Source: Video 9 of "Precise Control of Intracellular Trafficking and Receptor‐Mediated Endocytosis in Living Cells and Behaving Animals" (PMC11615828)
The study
The authors build and test a tool intended to tether chosen vesicles to the cytoskeleton on demand. One partner of an inducible dimerizing pair (FKBP) is put on a vesicle marker and the other (FRB) on a cytoskeleton-binding protein; rapamycin makes FKBP and FRB bind each other.

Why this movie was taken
To compare two versions of the microtubule anchor. Live COS7 cells express LAMP1-mNeon-FKBP (green, left column), which labels lysosomes, plus a microtubule-bound anchor: EMTB-CFP-FRB with one FRB copy (upper row) or EMTB-CFP-FRBx2 with two tandem copies (lower row). The anchor's CFP channel is not shown. The right column (labelled "Tracjectory") shows computer-tracked paths of the green spots; the paper describes such tracks as mean speed trajectories, but no colour key is visible in the two frames seen. Cells were treated with 100 nM rapamycin; the moment of addition is not stated in the caption. Widefield fluorescence, one frame every 2.5 s, printed clock 0 to 750 s. Scale bar 10 µm.

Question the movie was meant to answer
How do LAMP1-labelled lysosomes move over the recording with rapamycin treatment, and does the number of FRB copies on the microtubule anchor make any difference?

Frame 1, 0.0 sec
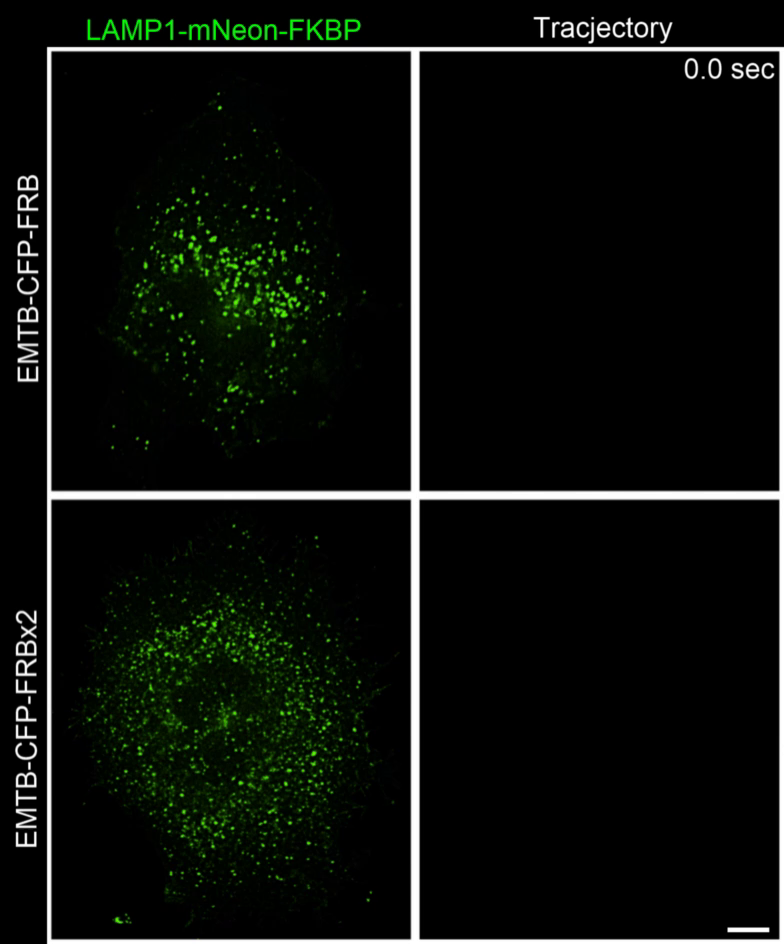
Lysosomes in these two COS7 cells normally travel along microtubules in stop-and-go runs: kinesins carry them toward the periphery and dynein toward the centrosome, with pauses and short diffusive jiggling between runs. Here LAMP1, a lysosomal membrane protein, carries mNeon and FKBP, with FKBP presumably on its cytosolic tail. EMTB, the microtubule-binding domain of ensconsin, holds FRB on the microtubule lattice. Rapamycin should bridge the two, so that many static links resist the motors. Tandem FRB offers each anchor two docking sites, which might raise the number of links per lysosome and strengthen the brake.

At time zero, the single-FRB cell holds fairly large, bright lysosomes concentrated in the central cytoplasm, with fewer scattered outward. The FRBx2 cell holds many more, smaller LAMP1 puncta spread through most of its cytoplasm around a dim area that is probably the nucleus. This difference may be ordinary cell-to-cell variation or expression level; one cell each cannot assign it to the anchor. The empty track panels mean only that no path has accumulated yet, not that lysosomes are still. A single frame cannot show motility, nor whether rapamycin is already present.

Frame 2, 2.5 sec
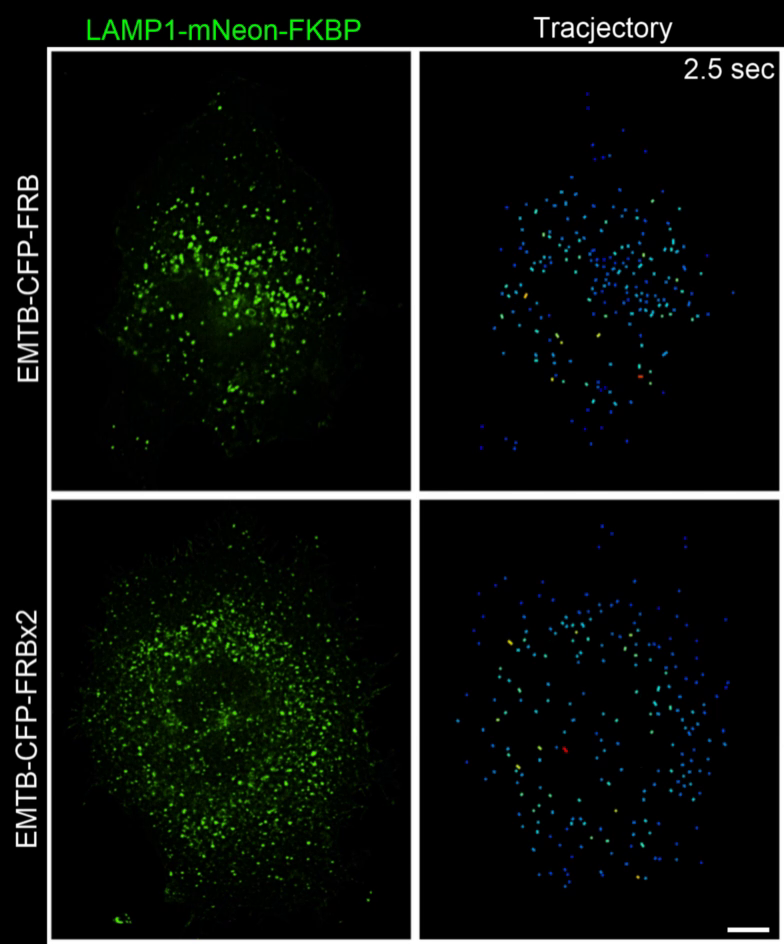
Most tracked lysosomes in both cells barely move over these 2.5 s. Their first path segments are little more than dots, and the LAMP1 puncta keep almost the same arrangement. A few make clearly longer steps, up to roughly a micrometre, which is compatible with motor-driven runs. The short steps could be pauses, confined jiggling or tethering, and one interval cannot separate these.

The longest segments sit at one end of the colour scale and the outlying, nearly stationary spots at the other, so that scale probably runs from slow to fast. On that reading, the outermost lysosomes are mostly slow in both cells, while the faster ones lie mainly farther in. If each colour is a whole-track mean, it also includes later movement.

The FRBx2 cell has far more LAMP1 puncta than tracks, so only a subset is sampled. Both cells contain slow and fast lysosomes, giving no evidence yet that the second FRB matters.

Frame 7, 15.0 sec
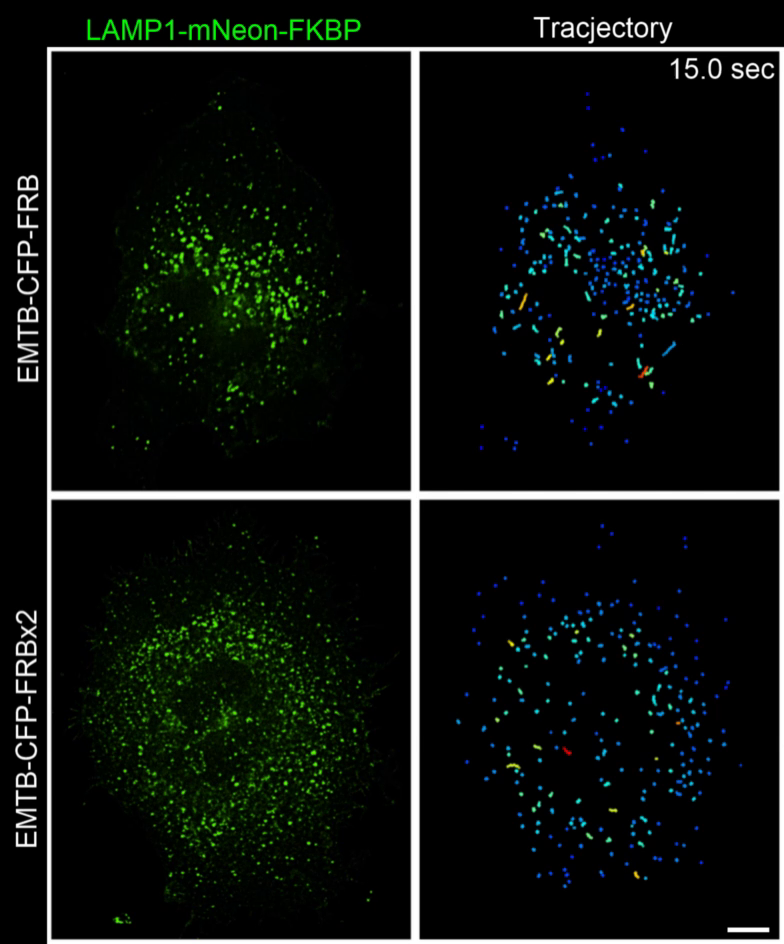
Lysosomes in the single-FRB cell are now visibly travelling, while most tracked ones in the FRBx2 cell stay nearly in place. In the single-FRB cell, many paths between the central cluster and the edge have lengthened. Two fairly straight ones reach roughly 4 µm, averaging about 0.3 µm/s with most of the distance covered by 10 s, which fits motor-driven microtubule runs followed by slowing. The crowded central lysosomes and outermost ones hardly move, so mobility varies within the cell.

In the FRBx2 cell only a few paths extend by one or two micrometres. Stronger tethering could explain this, but so could a cell difference present before rapamycin, or harder tracking among its dense puncta.

One of the two long single-FRB paths carries a slow-end colour despite its early run. If colour is a whole-track mean, that lysosome probably slows later; a fast-coloured FRBx2 path that barely grows may simply be a short track. Colour therefore does not report current speed.

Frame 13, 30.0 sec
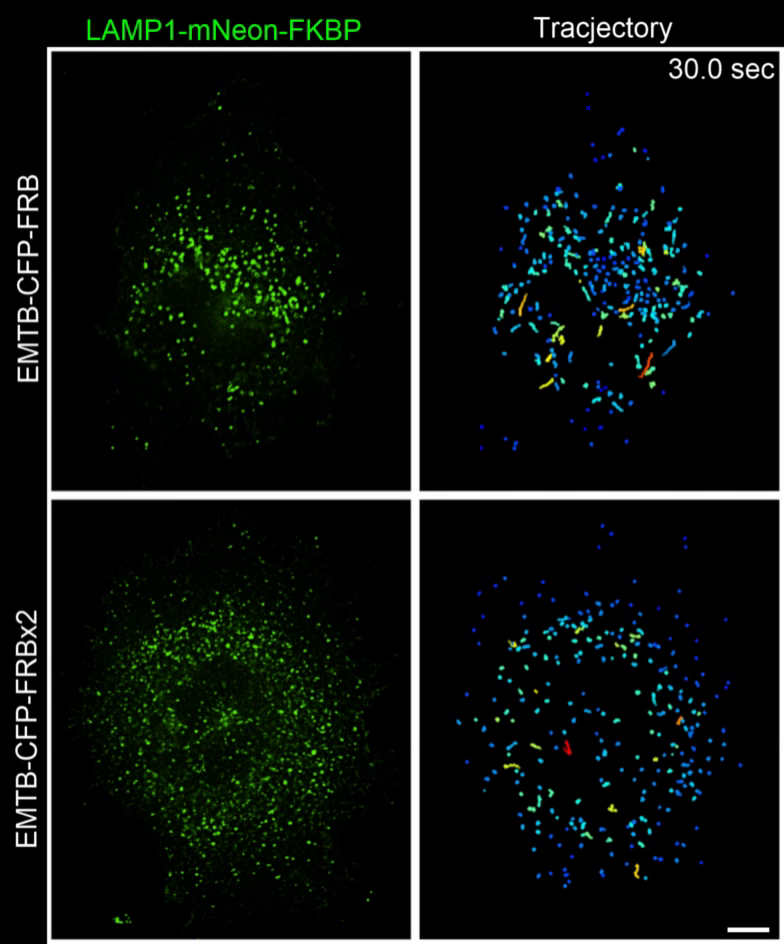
Lysosomes in the single-FRB cell continue stop-and-go transport, with individual organelles switching state at different times. The fastest-class path between the central cluster and the cell edge roughly doubles to about 6 µm, extending inward; probably dynein drives this, although microtubule polarity is not shown. The slow-class lysosome that ran early has added almost nothing since 15 s, consistent with its low whole-track mean. Many other paths lengthen by a micrometre or so, while the crowded central lysosomes remain confined.

In the FRBx2 cell most lysosomes still barely leave their starting points. The fastest-class one adds a second leg at a sharp angle, so it turns back or changes track and gains little net distance. Its track was therefore not simply short, as I suggested earlier. Opposing motors or a microtubule crossing could cause the turn.

Neither cell shows an abrupt, cell-wide arrest that would mark tethering onset. The mobility difference persists, but its cause remains unresolved.

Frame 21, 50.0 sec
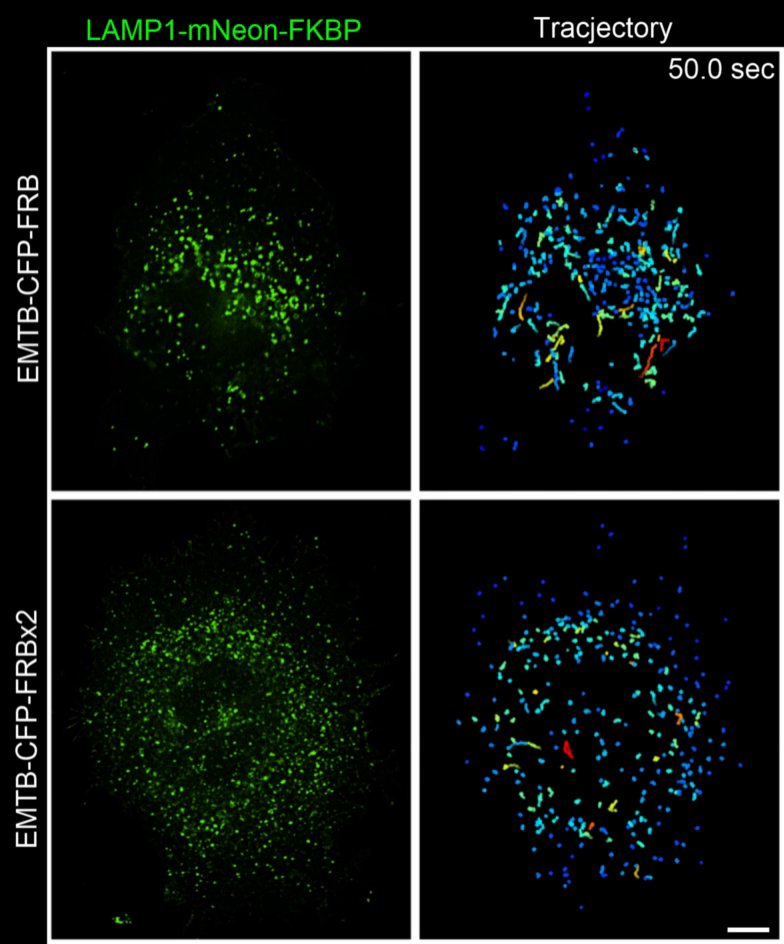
Lysosomes in the single-FRB cell keep making separate, brief runs, while those in the FRBx2 cell mostly stay confined. In the first cell, the long fast-class path extends only a little further inward, so that organelle has slowed. Beside it a newly tracked lysosome enters the fast class and soon turns sharply, perhaps switching motors or microtubules. A slow-class path on the other side of the cell also grows to several micrometres, while the outermost lysosomes remain fixed.

In the FRBx2 cell, the fastest lysosome adds another leg that folds back toward its start, moving quickly with little net travel. Opposing kinesin and dynein could produce this, but among such dense puncta the tracker might also be swapping neighbours. A new fast-class spot appears nearby, so rapid movement is not abolished.

Because paths accumulate, their growing coverage does not mean faster transport. Neither cell shows a general arrest, and the difference between them has been present since early on, leaving tethering unproven.

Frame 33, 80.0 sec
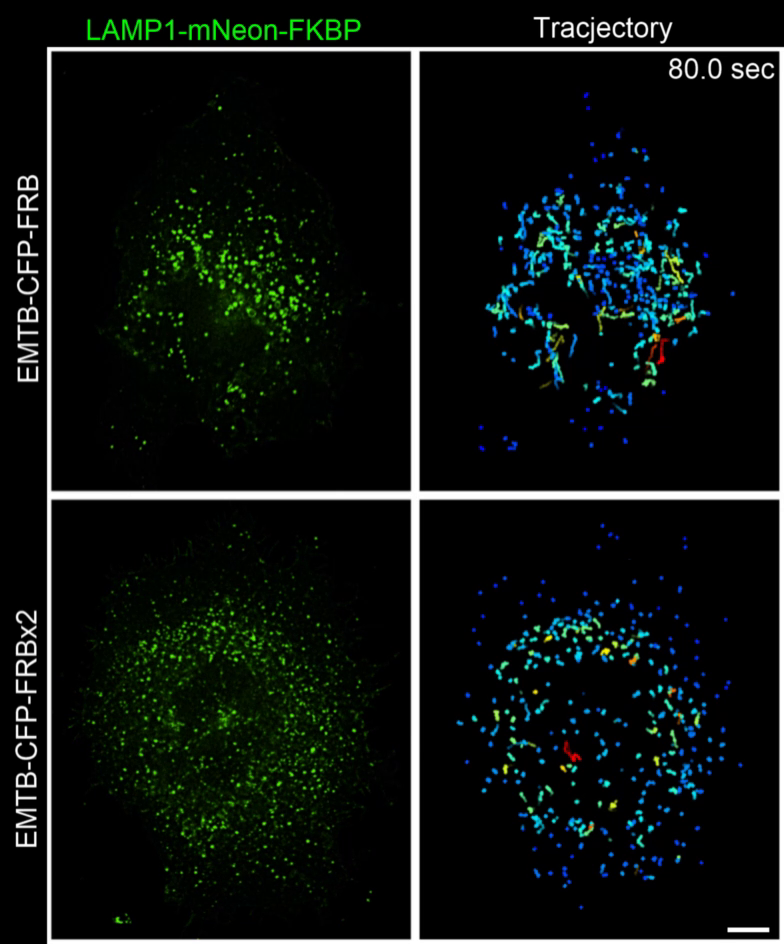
Lysosomes in the single-FRB cell still make brief, directed runs, so motors continue to move some organelles despite any links to EMTB. The newer fast-class lysosome near the long inward path runs outward by about 60 s, leaving a fairly straight track of several micrometres, then adds little. Its direction suggests kinesin, and the opposite run beside it suggests both motor classes work in this region. Other lysosomes toward one edge of this cell extend their paths or start new fast ones, while the central cluster and outermost organelles stay confined.

In the FRBx2 cell, most lysosomes remain nearly in place. The fastest shifts by roughly 2 µm from its folded path, so it now gains some net distance.

Several older paths dim or vanish in both cells, correcting my statement that paths simply accumulate: their loss reflects a limited trail display, not lysosome arrest. Neither cell shows a sudden change attributable to rapamycin.

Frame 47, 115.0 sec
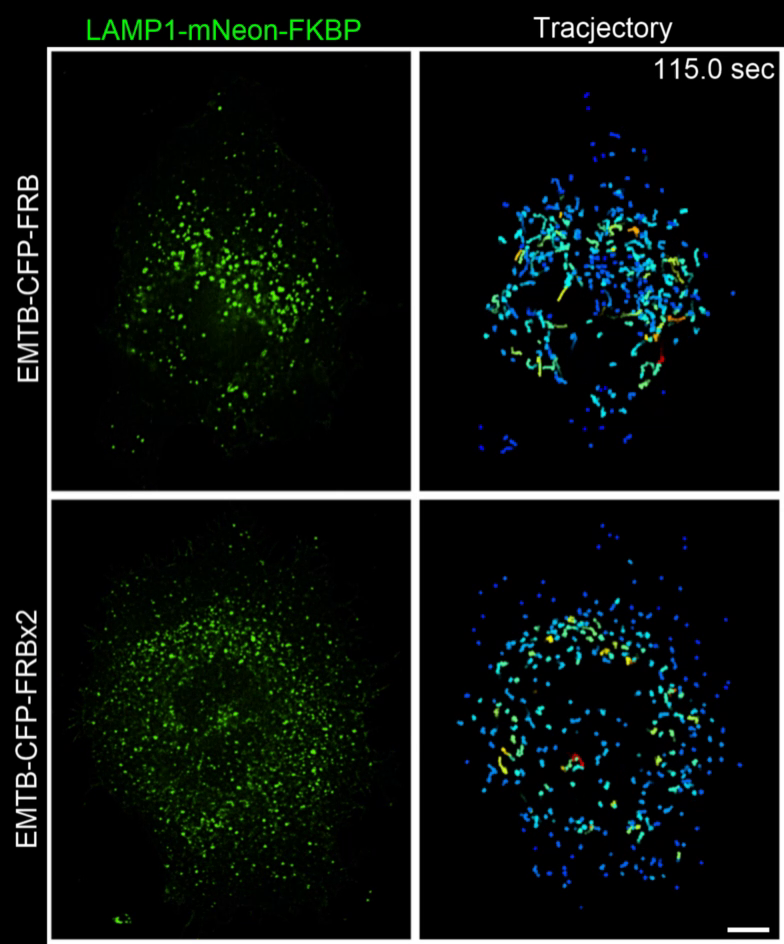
Motors still pull individual lysosomes into long runs in both cells, well into the recording. In the single-FRB cell, a lysosome leaves the edge of the central cluster after about 102 s and covers roughly 5 µm in a nearly straight line by 115 s, around half a micrometre per second, typical of motor-driven microtubule transport. A second one makes a several-micrometre run on the same side of the cell. The earlier fastest lysosome has paused: its trail shrinks to the end of its outward run as older segments expire.

In the FRBx2 cell, a lysosome at the border of the dense zone makes a comparable run of about 5 µm, mostly by the early 90s of seconds, then stalls. The central fastest one only shifts locally. The tandem anchor therefore does not prevent directed transport here, at least for a few organelles; these may carry few links, or rapamycin may not yet have acted. Most others remain confined, as before.

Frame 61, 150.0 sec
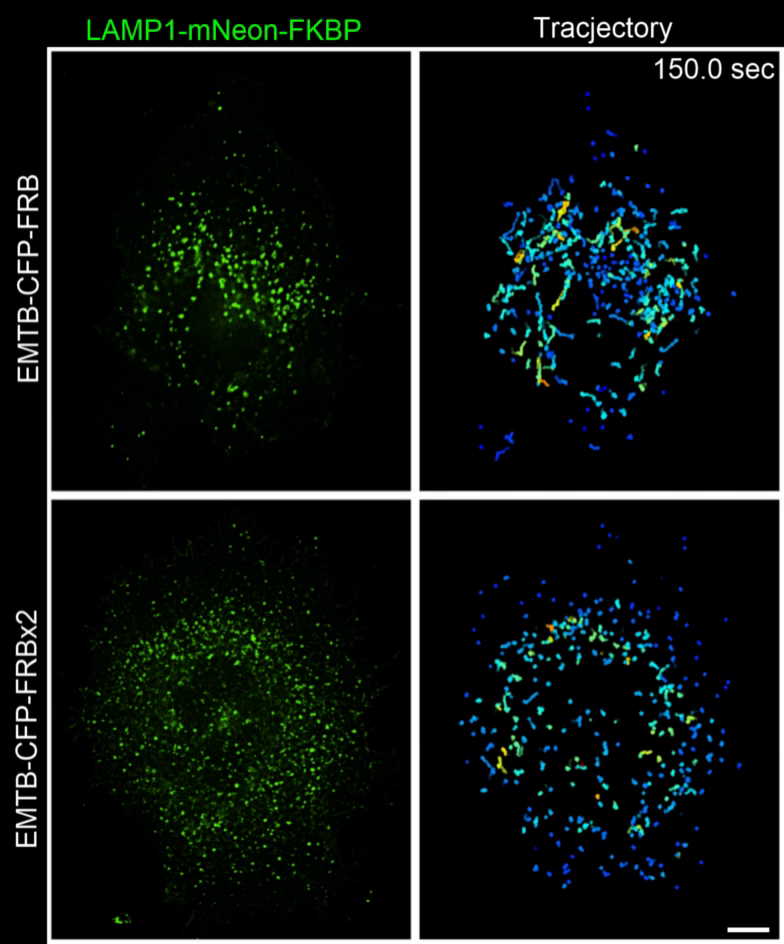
Lysosomes in the single-FRB cell keep taking turns at motor-driven runs. Between about 120 and 130 s, one on the flank of the central cluster starts a new fast-class path of several micrometres, then adds little. The lysosome that left the cluster just before 115 s creeps only another micrometre or two, so its run has given way to a near pause. A lysosome in the far periphery also shifts by a few micrometres, so my description of the outermost ones as fixed was too strong.

In the FRBx2 cell, new fast-class tracks appear within and inside the dense ring but stay short, and the earlier 5 µm runner remains stalled. These short movements could reflect links resisting the motors, or simply jiggling and brief associations in a crowded field.

The fastest track in each cell disappears entirely by about 140 s. A paused lysosome should still leave a dot, so the tracker probably lost these, and their loss is not evidence of tethering. Neither cell shows a general slowdown.

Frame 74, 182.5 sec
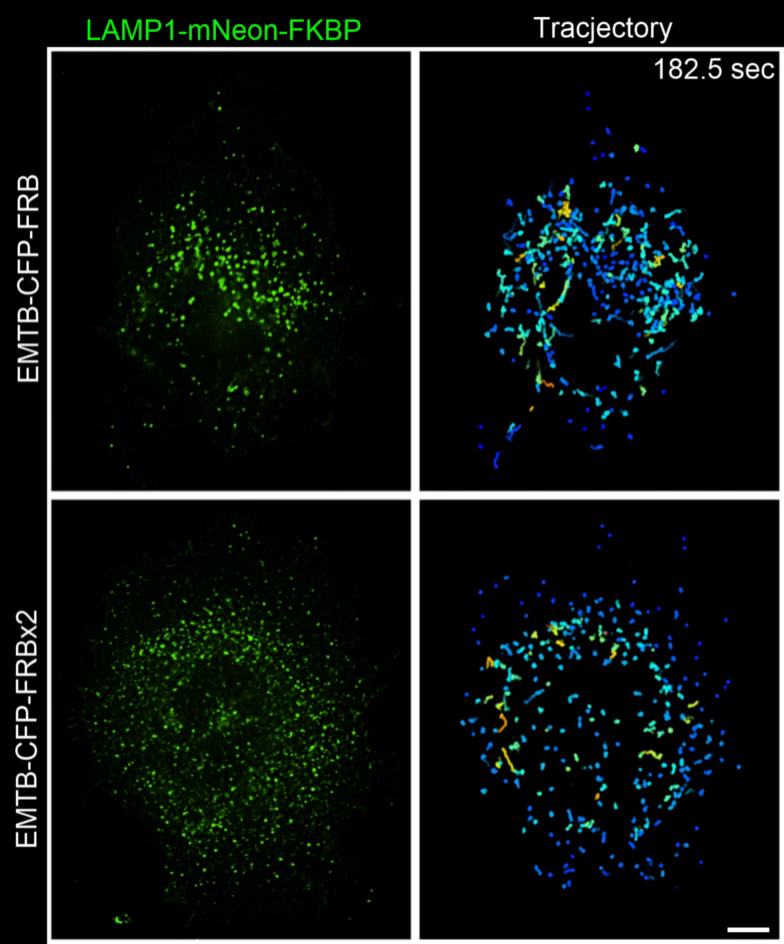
Motors still move individual lysosomes in both cells, and the overall activity of each cell is unchanged. In the FRBx2 cell, two new fast-class paths appear along one flank of the dense ring from about 160 s and grow to a few micrometres, one of them curved. Close to where the earlier 5 µm runner stalled, a path lengthens again between about 165 and 172 s; that organelle may have restarted, or a neighbour may have run past it. Inside the ring, a slow-class lysosome draws out a straight path of a few micrometres. Such runs suggest that any rapamycin-made links to the tandem anchor are absent, too few or too short-lived on these organelles to hold them.

In the single-FRB cell, one slow-class path extends by a few micrometres and a new fast-class spot appears toward the far periphery at the end. Some longer trails shorten because each shows only about the last 70 s, but other lysosomes begin new runs at about the same rate as before. The puncta still move about 0.07 µm/s from frame to frame on average, as in the preceding minutes, so stop-and-go transport is simply passing from one organelle to another.

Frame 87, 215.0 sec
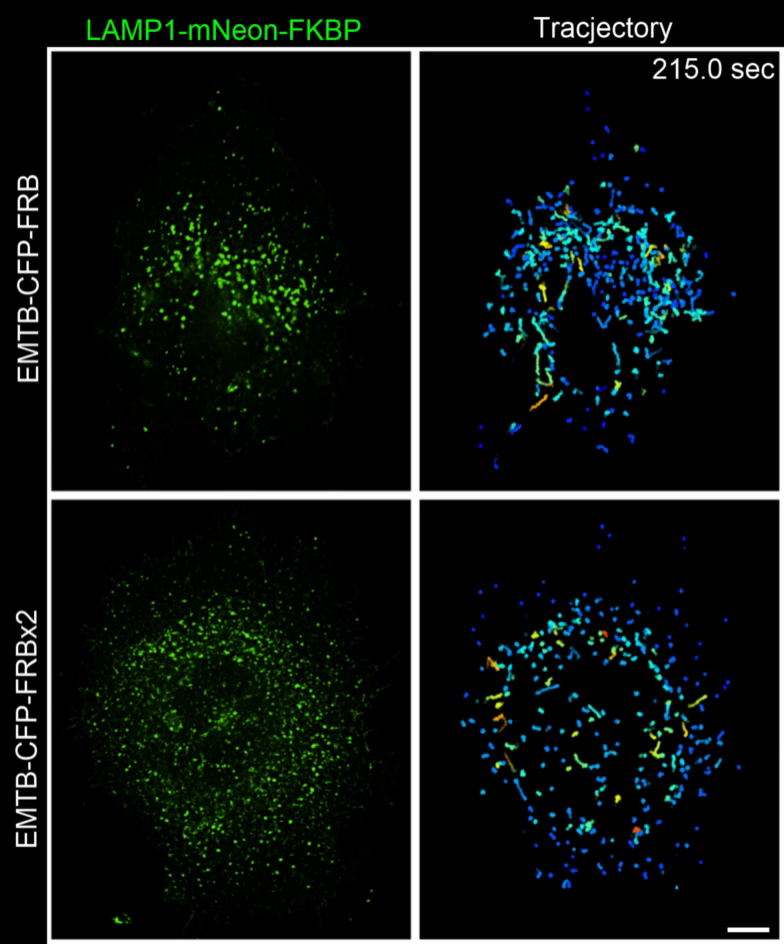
Motors still carry lysosomes over long distances in the single-FRB cell. The new fast-class lysosome in the far periphery moves inward by roughly 5 µm, mostly by 205 s, then adds little; its direction suggests dynein. Along the flank of the dim, probably nuclear area, a mid-speed path lengthens markedly away from the central cluster from about 200 s. By the end a second line lies beside it, from either a turning lysosome or a neighbour on a nearby microtubule. Another run of several micrometres appears on the opposite flank.

In the FRBx2 cell, activity shifts to the other side of the dense ring, where short fast-class paths grow while older trails fade. The highest-class spots there stay almost in place, so they probably reflect rapid local movement or tracking switches rather than transport. Lysosome distribution barely changes in either cell, and neither shows a general arrest.

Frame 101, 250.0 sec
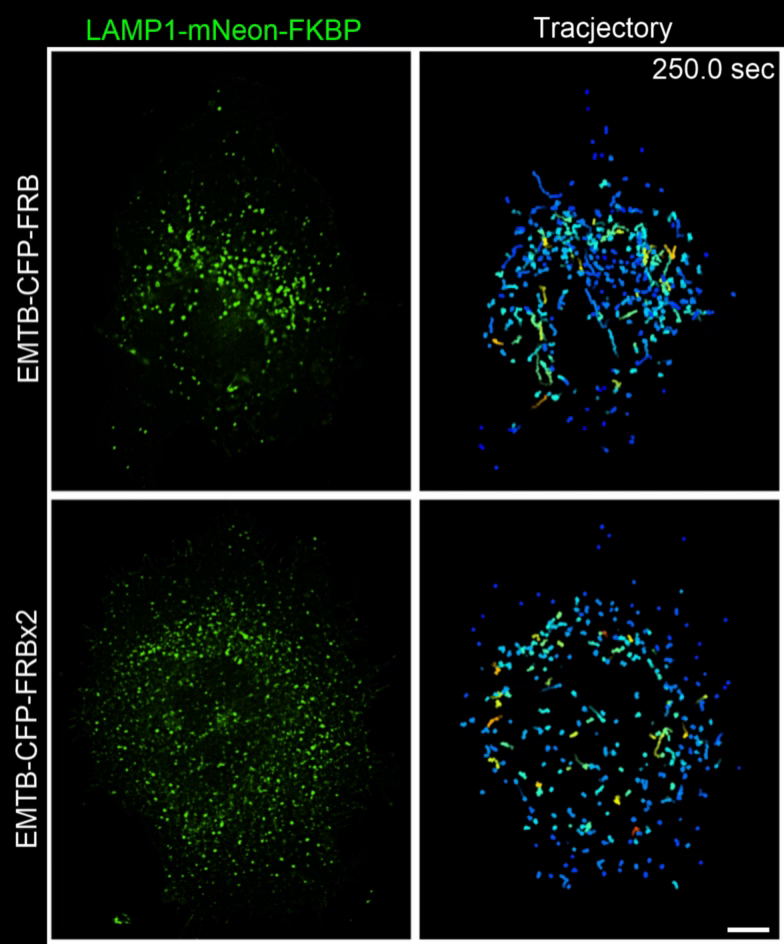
Individual lysosomes in the single-FRB cell still make long runs, and a smaller share of those in the FRBx2 cell do too. In the first cell, one leaves the outer edge of the central cluster and travels along a curved path of roughly 6 to 7 µm, mostly before 240 s. The single LAMP1 punctum stays at the outer tip as the path grows, so the run is outward and probably kinesin-driven; its slow-class colour suggests long pauses elsewhere in its track. Along the dim, probably nuclear area, another trail loses its far end and extends toward the cluster, probably a dynein-driven inward run. A fast-class path of a few micrometres also grows within the crowded flank, so crowding does not confine every lysosome there.

In the FRBx2 cell, the longer trails on one flank shorten as old segments expire, while on the opposite flank a path grows to several micrometres and folds. Most new tracks are shorter. Average speed there has not changed, so these are shifts in which lysosomes run, not a sign of tethering. LAMP1 distribution stays nearly unchanged in both cells, with no general arrest.

